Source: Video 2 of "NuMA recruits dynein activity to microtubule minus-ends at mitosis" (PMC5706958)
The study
The authors use laser ablation and quantitative live imaging in dividing mammalian cells to ask how proteins, including the motor dynein, its partner dynactin and the microtubule-binding protein NuMA, are positioned on spindle microtubules.

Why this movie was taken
Minus-ends are normally buried in the dense spindle, so a laser is used to cut a kinetochore-fiber (k-fiber, a microtubule bundle whose plus-ends couple to a chromosome) and create new minus-ends at a known time and place. The cell is a mitotic PtK2 cell (rat-kangaroo kidney epithelium) expressing GFP-NuMA, with no dynein inhibition. Green is taken to be GFP-NuMA and red the spindle microtubules (siR-tubulin dye). One panel, a single spinning-disk confocal slice. 'X' marks the cut, an arrowhead the new minus-ends, '*' the plus-end of the cut k-fiber. The clock is min:s, with 00:00 the first frame after ablation; it runs from -00:54 to 01:36. Frames are typically 7 s apart before the cut and 3.5 s after. Scale bar 5 µm.

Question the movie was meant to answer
What happens to the GFP-NuMA signal and to the cut k-fiber after ablation, where and when?

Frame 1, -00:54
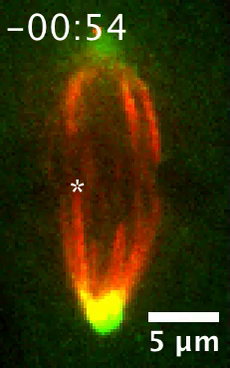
This PtK2 cell has built a bipolar mitotic spindle, with k-fibers running from two poles toward chromosomes that are unlabelled here. Each k-fiber's plus-ends couple to a kinetochore, while its minus-ends lie mostly toward the pole. From other work, NuMA binds microtubules and partners with dynein–dynactin, a minus-end-directed motor, and together they gather minus-ends into focused poles.

The spindle is intact and looks like metaphase, about 19 µm from pole to pole. The siR-tubulin-labelled bundles bow outward and converge at the poles, and the opposing sets end around a dim middle zone where the chromosomes presumably sit. GFP-NuMA is concentrated in a dense cap at the pole serving the marked k-fiber and fades within a few micrometres along the bundles, with no distinct patch near the marked plus-end. The opposite pole carries much weaker NuMA and tubulin, probably because it lies partly outside this single confocal slice.

This distribution cannot show whether NuMA recognizes minus-ends themselves or accumulates because poles are crowded with microtubules. Cutting the marked k-fiber will put fresh minus-ends away from the pole, testing whether NuMA gathers there, how quickly, and whether the severed fiber is then moved.

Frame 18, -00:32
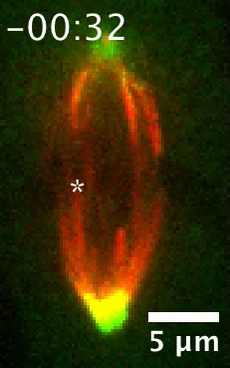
The spindle is holding a metaphase-like steady state. Over these 22 s the two poles stay about the same distance apart, and the marked k-fiber still runs unbroken from near its plus-end into the focused pole. That constancy need not mean the fiber is static: in other PtK work, k-fiber tubulin moves poleward at roughly half a micrometre per minute while plus-end assembly balances minus-end loss. Uniform tubulin labelling would hide such flux here.

NuMA also stays put, forming the same dense polar cap with no patch along the marked fiber, so an uncut fiber shows no NuMA build-up away from the pole in this window. NuMA at the opposite pole looks somewhat brighter and more compact than at the start, while the marked fiber looks fainter. Slight tilt or focus drift explains both more simply than recruitment or disassembly, and fits the earlier suggestion that the opposite pole lies partly out of the slice.

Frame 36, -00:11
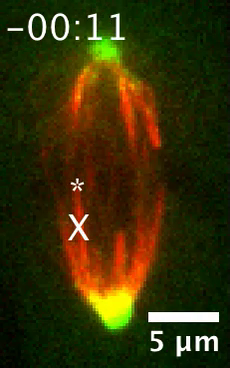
The spindle is still in its pre-cut steady state, with the poles about as far apart as before and the marked k-fiber visible on both sides of the planned cut. There is no recoil, bending or loss of tubulin to suggest it has been severed, although the X hides the site itself.

The cut site lies roughly 3 µm poleward of the plus-end and well outside the NuMA cap. A cut here should leave a short, kinetochore-attached stub with new minus-ends where NuMA is not enriched now, so a later patch could not be mistaken for the polar pool. In other work, the pole-side remnant's new plus-ends depolymerize quickly, whereas the stub's minus-ends persist.

NuMA at the opposite pole has become steadily brighter and more compact, while the pole serving the marked fiber has shifted sideways by about half a micrometre. Slight spindle tilt bringing the opposite pole into the slice probably explains both, though added NuMA there cannot be excluded.

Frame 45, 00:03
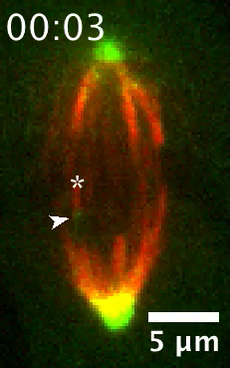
The laser has severed the k-fiber, leaving a kinetochore-side stub about 2 µm long, and NuMA is beginning to gather at its new minus-ends. A tubulin-poor gap of nearly 3 µm separates stub and pole-side bundle in the first frame after the cut, and the neighbouring outer bundle has lost its reach toward the equator too. Laser damage plus rapid shrinkage of exposed plus-ends probably opened the gap, although depolymerization was not seen directly. Bleaching could mimic a gap, so later stub movement will be the better test of severing.

NuMA is no higher than before the cut at 00:00, but by 00:03 forms a weak yet distinct spot at the stub end, with a fainter streak extending poleward. Its position, well away from the polar cap, suggests local recruitment to new minus-ends within seconds. The stub has not moved poleward; its marked plus-end, if anything, sits about 0.2 µm farther from the pole. Other work reports such a recoil when a cut releases tension between sister kinetochores [PMC5372008], but this shift is too close to the resolution limit to claim. NuMA's first appearance therefore precedes any visible transport.

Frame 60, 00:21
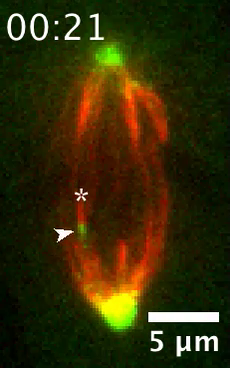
The freed k-fiber stub is gathering NuMA at its new minus-ends and has started moving poleward. NuMA stays faint through 00:07, then condenses from about 00:10 into a compact spot confined to the stub's pole-facing tip, nearly levelling off by 00:17–00:21 at about three times its 00:03 intensity. It builds up while still several micrometres from the polar cap and leaves the rest of the stub largely bare, which favours recognition of minus-ends over simple accumulation where microtubules are crowded.

Movement begins between 00:07 and 00:10, while NuMA is still rising. By 00:21 the stub has travelled almost 1 µm, bringing its tip about 0.75 µm closer to the pole, or roughly 3 µm/min. That is several times faster than typical PtK flux and supports true severing rather than bleaching. NuMA probably links the minus-ends to dynein–dynactin, which walks along neighbouring microtubules and pulls the stub as cargo, though dynein is not visible here. Plus-end and minus-end advance together at nearly constant stub length, so the kinetochore is probably being towed too. NuMA's appearance before movement fits this order but does not prove causation.

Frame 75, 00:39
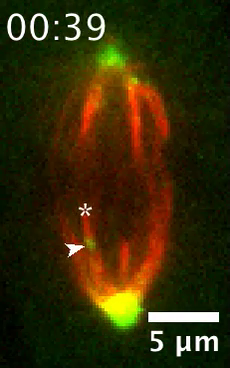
Transport of the severed stub is now sustained, and its NuMA-bearing minus-ends lead the way. The NuMA spot comes about 1.3 µm closer to its pole in 18 s, roughly 4 µm/min and slightly faster than the earlier pace. It advances in steady steps while the pole itself barely moves. The plus-end follows by about 1.1 µm at nearly unchanged stub length, so the whole fiber is moving rather than shrinking from its new end.

The gap is closing from both sides. Tubulin ahead of the stub tip climbs from near mid-spindle background toward the level of the stub, and the neighbouring outer bundle regains part of its reach toward the equator, probably as pole-side microtubules regrow or return to this slice. The stub also pivots, its minus-end swinging inward until, by about 00:35–00:39, it meets or overlaps a pole-connected bundle. This tip-first reorientation favours pulling at the minus-end over a push from the chromosome side. Dynein, tethered there through NuMA, is probably walking along that bundle, although overlap in one slice does not prove contact.

NuMA remains confined to the tip, peaking modestly at 00:28–00:32 and then easing back, so net recruitment has probably reached a plateau, though focus changes could shift these levels.

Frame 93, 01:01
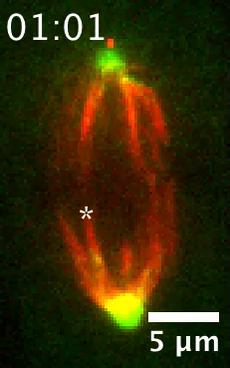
The severed stub is being drawn back into the spindle, and its two ends no longer move together. The NuMA-marked minus-ends keep advancing, coming about 1 µm closer to their pole at roughly 3 µm/min. The plus-end follows by about 0.4 µm until 00:50, slips back slightly, then holds.

The distance from plus-end to NuMA spot therefore grows from about 2.4 to 3.4 µm, with tubulin signal between them. The stub probably lengthens by adding tubulin at the kinetochore while its minus-ends are pulled poleward, the chromosome and sister k-fiber resisting. NuMA sliding off onto a neighbouring bundle could also stretch this distance, and uniform tubulin labelling cannot exclude that.

By about 00:50 the stub tip merges with pole-directed microtubules, and by 01:01 they form an apparently continuous path to the pole. NuMA loses about a third of its intensity and stretches along the bundle at 00:50–00:57, then is compact again and back to its 00:39 level by 01:01, still about 4 µm short of the pole's centre. Minus-ends spreading out as they enter the bundle and then regathering could explain the dip, as could a brief focus change. Either way, NuMA is not lost at merging, and reconnection seems to begin along neighbouring microtubules before the minus-ends arrive.

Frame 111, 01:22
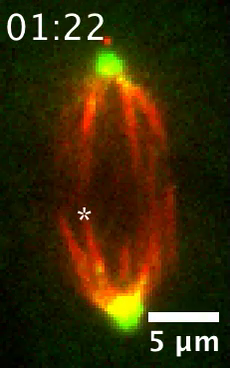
The stub's minus-ends are still being drawn poleward, but more slowly now that they lie within pole-connected microtubules. The NuMA spot comes about 0.6 µm closer to its pole in 21 s, roughly 1.8 µm/min or a little over half the previous pace, and remains some 3.5 µm short of the pole's centre. It is compact and, through about 01:11, as bright as it was on the freely moving stub at 00:21. Because it stays distinct and keeps moving inside the continuous tubulin path, NuMA is probably still marking the incoming minus-ends.

The plus-end barely moves, so its distance from NuMA grows further, from about 3.4 to 4.1 µm. Dynein probably still pulls the minus-ends while resistance from the chromosome and sister k-fiber holds back the plus-end and slows transport. Plus-end assembly would have to run near 2 µm/min. In other work, cut PtK2 k-fibers regrow at about 0.85 µm/min averaged over five minutes, already faster than flux [PMC10348741], so NuMA sliding along neighbouring microtubules may contribute. Pole separation is nearly unchanged, suggesting a local repair rather than a rearrangement of the whole spindle.

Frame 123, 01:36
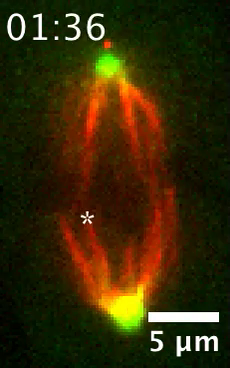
The cut k-fiber now looks reincorporated into its half-spindle, and its minus-ends can no longer be told apart from the microtubules around them. The NuMA spot is still distinct at 01:22, loses more than half its contrast by 01:29 while edging poleward by only about 0.2 µm, and by 01:36 has blended into a diffuse signal along the bundle. It was not seen to reach the polar cap. NuMA may be releasing or spreading onto neighbouring microtubules as the minus-ends are integrated. Bleaching is unlikely to explain so fast a loss, because cytoplasmic NuMA and the polar cap hardly change. A slight focus change could hide the spot, since the fiber's tubulin also dims and NuMA at the opposite pole looks a little smaller.

The tubulin path from plus-end to pole stays continuous. The plus-end shifts poleward by only about 0.3 µm, and pole separation barely changes. Over the 96 s since the cut, NuMA recruitment came first, transport followed, and reconnection left the bipolar spindle intact, as expected if NuMA recruits dynein to minus-ends, though dynein itself was never seen here.

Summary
In this PtK2 spindle, k-fibers link chromosomes to poles, where NuMA is concentrated. From other work, NuMA partners with dynein–dynactin, which gathers minus-ends into poles. Until -00:11 the marked k-fiber was unbroken, with no NuMA patch along it. The cut left a stub about 2 µm long at 00:00. NuMA was weak but distinct at its new minus-ends by 00:03, condensed from about 00:10 and levelled off near 00:17–00:32. The stub moved poleward from 00:07–00:10 with this end leading, at roughly 4 µm/min by 00:39, and pivoted toward pole-connected microtubules while tubulin refilled the gap. It merged with them by about 00:50, and a continuous tubulin path to the pole had formed by 01:01. NuMA dimmed briefly on merging, recovered, slowed to about 1.8 µm/min by 01:22 and faded into the bundle by 01:36, short of the polar cap. The spindle stayed bipolar, consistent with NuMA recruiting dynein to haul loose minus-ends home.

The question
The movie answers this clearly for what, where and when. GFP-NuMA gathers specifically at the new minus-ends, several micrometres from the polar cap: weak at 00:03, compact from 00:10 and near its plateau by 00:21, whereas the -00:11 frame shows no patch. The stub moves poleward from 00:07–00:10, rejoins pole-directed microtubules by 00:50–01:01 and looks reincorporated at 01:36.

The mechanism is answered only partly. Enrichment at the tip favours minus-end recognition over microtubule crowding, and NuMA appears before movement. Dynein is neither visible nor inhibited, so its role in transport, and whether NuMA needs it to bind, remain untested in this single cell. The study's companion movies bear on both: with dynein–dynactin inhibited by p50, NuMA still gathers at a cut stub that hardly moves, and in a cell lacking NuMA a cut stub stays detached.

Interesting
1. The distance from plus-end to NuMA grows from about 2.4 to 4.1 µm between 00:39 and 01:22, faster than the average regrowth of cut PtK2 k-fibers in other work (about 0.85 µm/min, PMC10348741). Plus-end assembly under tension, or NuMA sliding along neighbouring microtubules, could explain it. The separation is fairly certain; its cause is not. Photomarked tubulin with a kinetochore label would distinguish them.

2. NuMA dims by about a third as the stub merges, recovers by 01:01, then fades before reaching the cap. It may redistribute once minus-ends are integrated, which would suggest that binding depends on their surroundings. Steady cytoplasmic NuMA makes bleaching an unlikely cause of the final fade, but confidence is low because focus change could contribute to both. Z-stacks with a second minus-end marker, plus photobleaching recovery of the spot, would test this.

3. Pole separation shrinks by about 1 µm between -00:11 and 01:36, too gradually to stand out between successive notes, and the opposite pole does most of the moving. Inward pull from the towed chromosome and sister k-fiber could contribute, but spindle tilt is equally plausible and slight shortening may precede the cut. Confidence is low; 3D pole tracking in cut and mock-irradiated cells would tell.

